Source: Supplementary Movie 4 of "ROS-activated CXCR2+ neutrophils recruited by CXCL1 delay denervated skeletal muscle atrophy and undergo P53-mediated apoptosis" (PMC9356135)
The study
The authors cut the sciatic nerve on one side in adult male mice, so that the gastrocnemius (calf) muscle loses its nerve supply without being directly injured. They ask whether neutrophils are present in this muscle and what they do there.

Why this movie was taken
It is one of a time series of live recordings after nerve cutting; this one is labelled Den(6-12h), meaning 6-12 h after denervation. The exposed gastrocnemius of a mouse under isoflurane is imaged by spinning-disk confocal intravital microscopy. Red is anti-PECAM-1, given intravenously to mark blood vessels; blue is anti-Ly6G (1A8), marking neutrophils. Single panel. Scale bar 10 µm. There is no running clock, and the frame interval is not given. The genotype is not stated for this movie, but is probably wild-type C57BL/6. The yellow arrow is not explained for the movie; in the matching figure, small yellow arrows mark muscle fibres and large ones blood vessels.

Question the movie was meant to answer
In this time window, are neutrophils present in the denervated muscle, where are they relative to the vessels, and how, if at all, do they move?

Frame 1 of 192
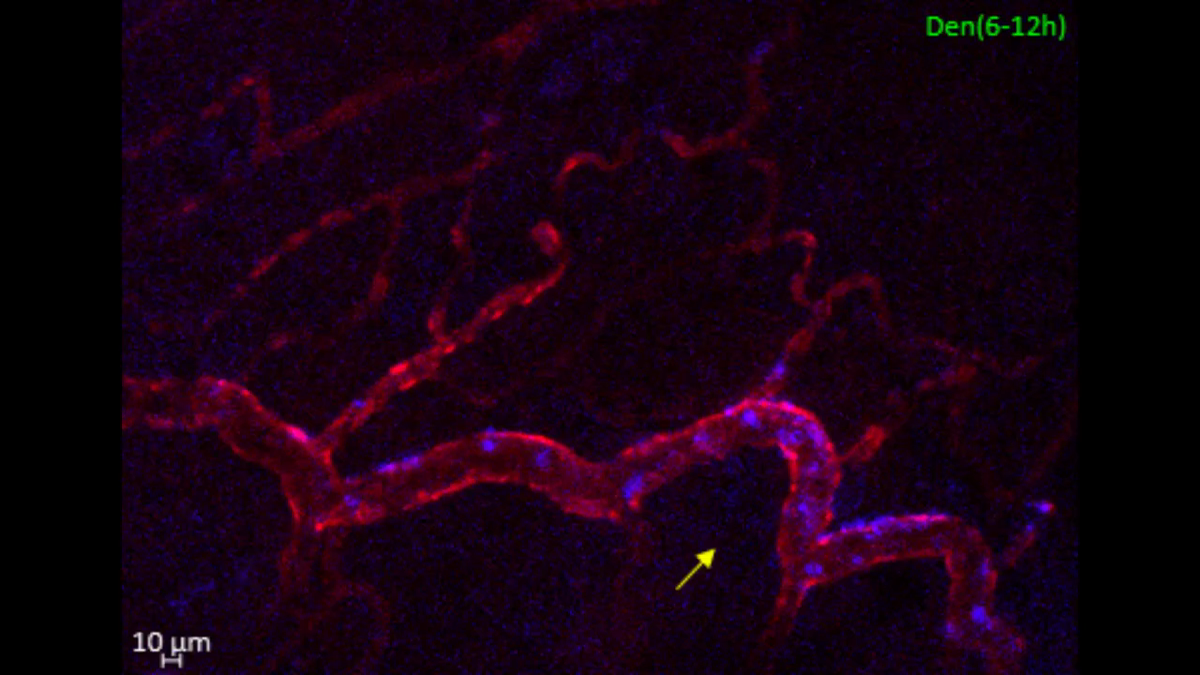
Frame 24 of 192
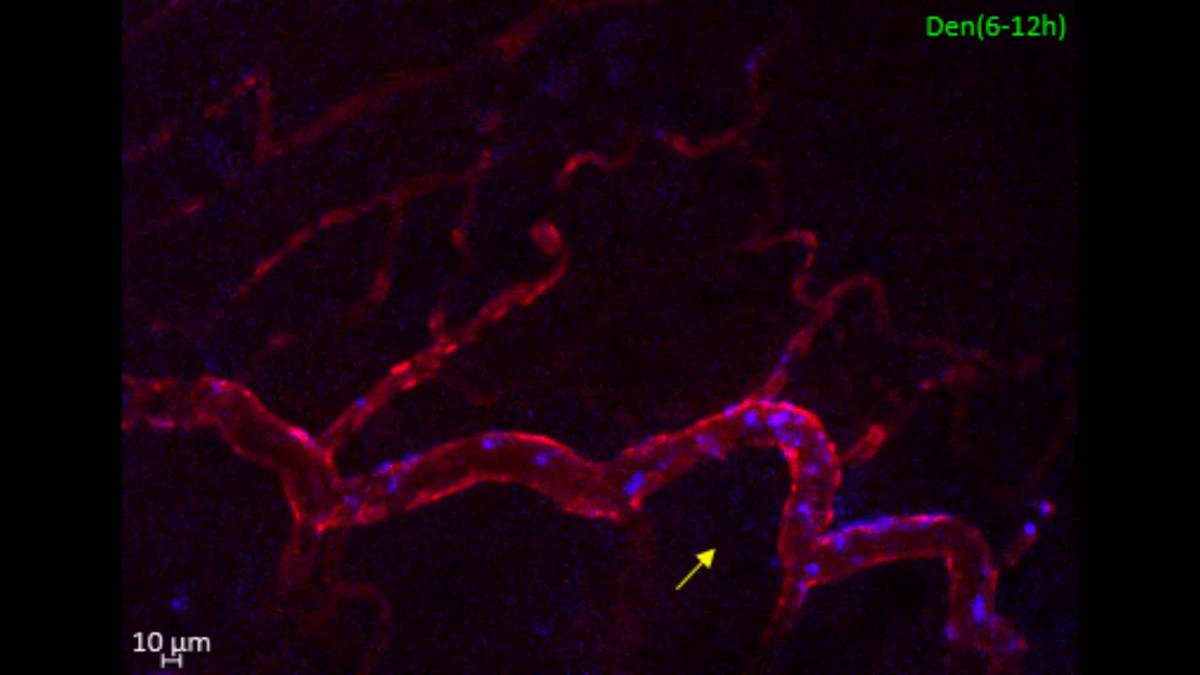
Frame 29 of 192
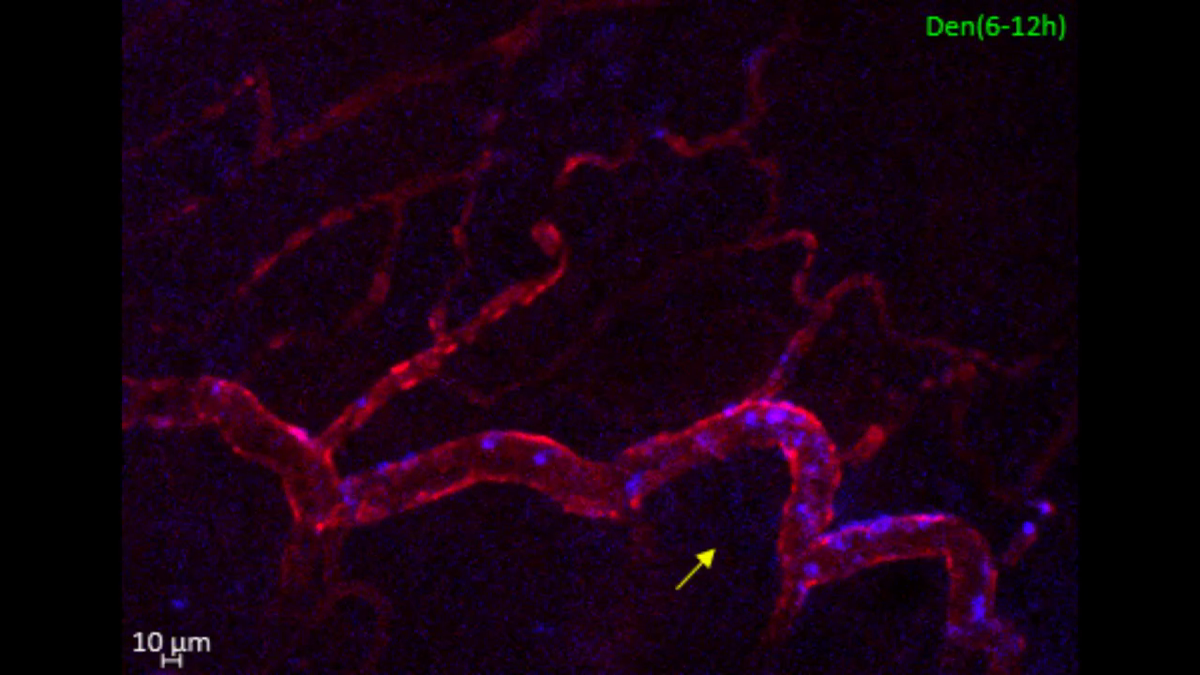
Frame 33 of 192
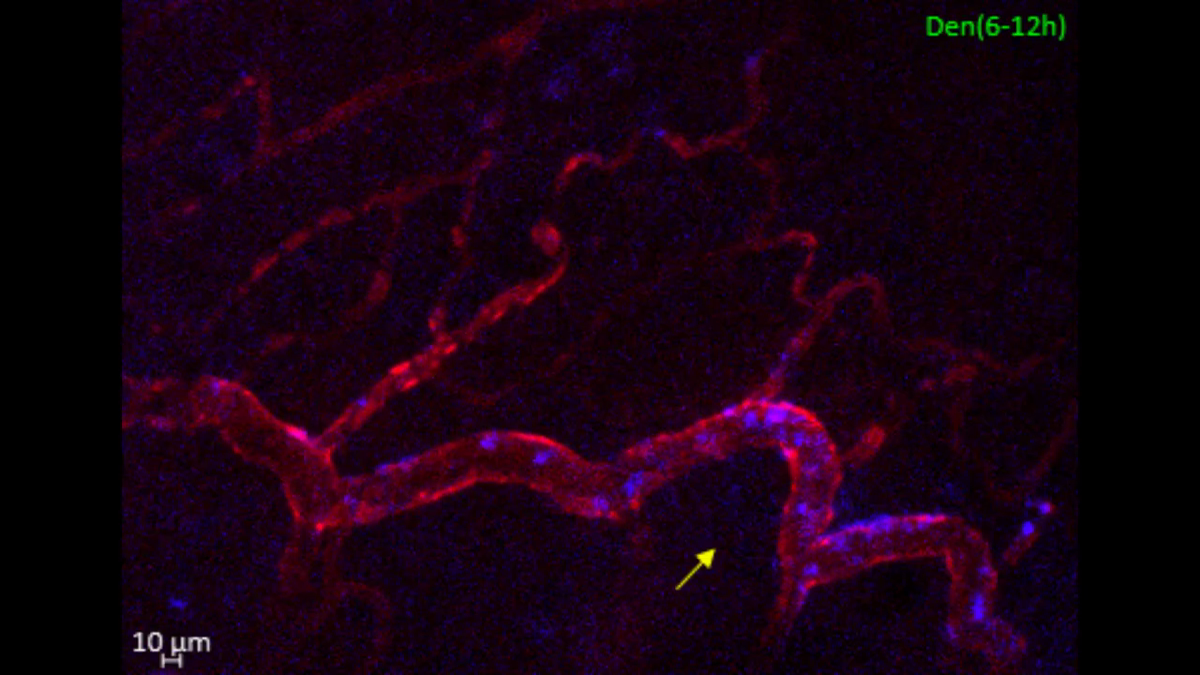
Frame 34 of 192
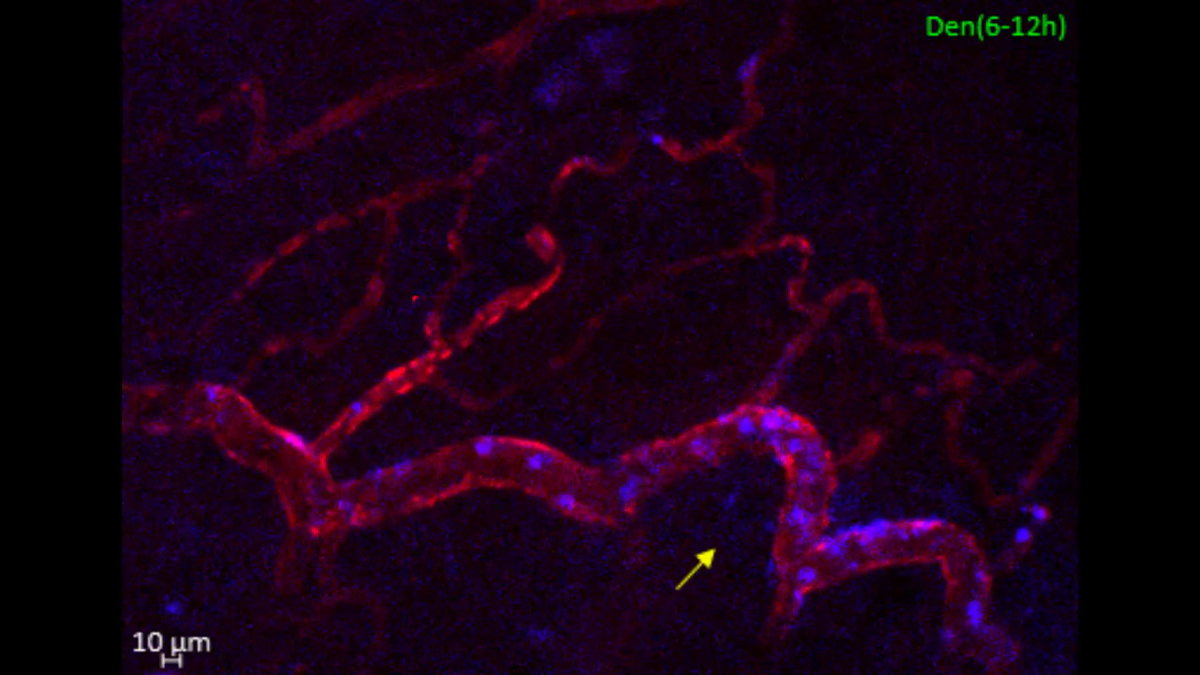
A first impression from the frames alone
Neutrophils line one wall of the lower limb, with small bumps past the endothelial line that persist without crossing. Seen: Ly6G signal is dense along one wall of the limb and sparse on the other from the first frame. Small bumps project slightly beyond PECAM-1, look most pointed around frames 159-192, keep roughly the same sites, and neither detach nor lengthen steadily. Inference: cells held between endothelium and basement membrane or pericytes, stalled protrusions at permissive spots, or cells above or below the wall in projection. A sidedness this strong on a straight stretch is not explained by vessel-wide activation; secondary flow near the bend, a cue from adjacent tissue, or optical tilt are possible.

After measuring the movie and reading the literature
Neutrophils collect along one wall of a venule
In one vessel of a muscle whose nerve had been cut, neutrophil signal lay mainly along one side of a short segment, and at a few places its edge reached a few micrometres past the vessel outline, but a single image plane cannot show whether any cell was leaving or why that side was favoured.

No file here can show why one wall is favoured or whether any cell lies outside the endothelium: there is no z-stack, wall-layer label, second vessel or sham animal. Everything below is 1 limb of 1 vessel.

Seen: the one-sidedness. After registering stage shifts I straightened the limb, about 19 um across. Upper-wall Ly6G, above the neighbouring tissue, exceeds the lower wall in 9 of 9 time blocks, 4-5 fold in the first 40 frames and 2 fold at the end, as the lower wall gains cells and the upper dims. The first reader saw the asymmetry but not its decay.

The earlier movies show the same vessel. At 0-2 h no cells line the limb (by eye). The bias is present at 2-3 h (net 11-20 against 0.3-4, about 3 cells) and 3-6 h (38-45 against 10-12). Independent repeats are therefore none. Of 146 brief blue objects, probably passing cells, 63 were in the lower third, 35 middle, 44 upper and 4 outside, so one-sided delivery is not supported.

Against a special wall: at 2-3 h two other segments are equally lopsided (1.93 and 1.79 against 1.72), and in the main movie four of five are brighter on the up or right side. The upper PECAM-1 peak is brighter, 134 against 97, and looks brighter before neutrophils arrive. These fit tilt or uneven labelling; the Methods say anti-Ly6G was topical. In favour of real adhesion, red walls at 2-3 h are nearly equal, 70 against 65. A bend effect is weak: one segment reverses once outside signal is removed, and a published curved model favours the inner wall.

The bumps are mixed. Blue is displaced 3-4 px left of red, and vertically by 0 +/- 1 px. After horizontal correction the upper-wall excess is a median 0.7 um, which the vertical uncertainty mostly covers, and up to 4 um locally. Of six windows, two keep a clear bump throughout; the rest fade, hover near zero, lie inside or change. In one, a small spot stands 6 um beyond the wall in 4 of 5 blocks between frames 121 and 160, then vanishes. It could be a fragment, part of a cell or something out of focus.

The source passages I read and Figs 3 and 4 report accumulation, crawling and tissue entry, not wall side or bumps. Preferred sites and dwelling under the endothelium are known. The likeliest reading, at about even odds, is patchy adhesion with mainly projected bumps.

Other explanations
For the sidedness:
(1) Optical tilt or focus, about 30%. For: PECAM-1 upper peak 134 vs 97; in M1 the upper wall looks brighter, by eye, before neutrophils arrive; up/right brighter in 4 of 5 segments. Against: in M2 red walls are nearly equal (70 vs 65) while Ly6G is one-sided; later gain on the lower wall shows it can be seen. Test needed: z-stack, not available.
(2) Topical anti-Ly6G reaching one side first, about 10%. For: Methods wording; outside blue 29-33 above vs 13-15 below. Against: labelled objects across the lumen and cells on the lower wall.
(3) Curvature, about 10%. For: the segment after the corner is loaded on its outer side (108 vs 28), as an intraluminal column. Against: other segments 1.69, 0.87, 1.16; the vertical segment reverses after subtracting outside (17.6 vs 29.2); a published curved model favours the INNER wall, at Reynolds 543; inertial secondary flow should be negligible at 19 um (established knowledge). Flow direction not determined.
For the bumps (separate question):
(4) True sub-endothelial retention or stalled protrusion at one or more places, about 20%. For: 2 of 6 windows persist; one spot 6 um out. Against: mostly sub-2 um overlap, no z, no wall labels.
(5) Channel misregistration as the whole cause, about 10%: real horizontally, vertical part uncertain by 1 px; it cannot account for the 3-7 px places.

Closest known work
Nearest: PMC6456621 (opened in passages): neutrophils use preferred entry and exit hotspots, one or two per 100 um of inflamed venule, not uniformly distributed, and often stay >20 min between endothelium and basement membrane. Same: focal use of the wall. Differs: crossings resolved, not denervation. Left as new: only a sided lining of one limb, seen in one vessel, without a cause.
PMC9672103 (opened in passages): about 70% of pericyte-breaching hotspots lie near perivascular mast cells; an outside cell can select a site. Differs: cremaster with TNF, cells resolved beyond the endothelium.
PMC6107195 (opened in passages): an in vitro curve biases leukocyte-like cells to the inner wall, opposite to the corner here.
PMC3448630 (abstract only): low-expression basement-membrane regions and pericyte gaps.
PMC4010495 (abstract only): neutrophil recruitment into exercised mouse muscle.

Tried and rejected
Not supported: 'sidedness is stable' (halves); 'no bump separates' (1 of 6 windows has a spot); 'all bumps are channel offset' (the 3-7 px places survive, a check, though the median may not); curvature as a general rule; 'the limb alone is one-sided' (two other segments match it at 2-3 h). Segments 1 and 2 of a check had misplaced centrelines and are discarded; a check replaces them. A search for blue outside the vessel mask found 9 sites, the brightest on this upper wall (x867 y519), the rest scattered. Near-duplicate frame pair at 65-66. Flow direction and rates not measured; no frame interval.

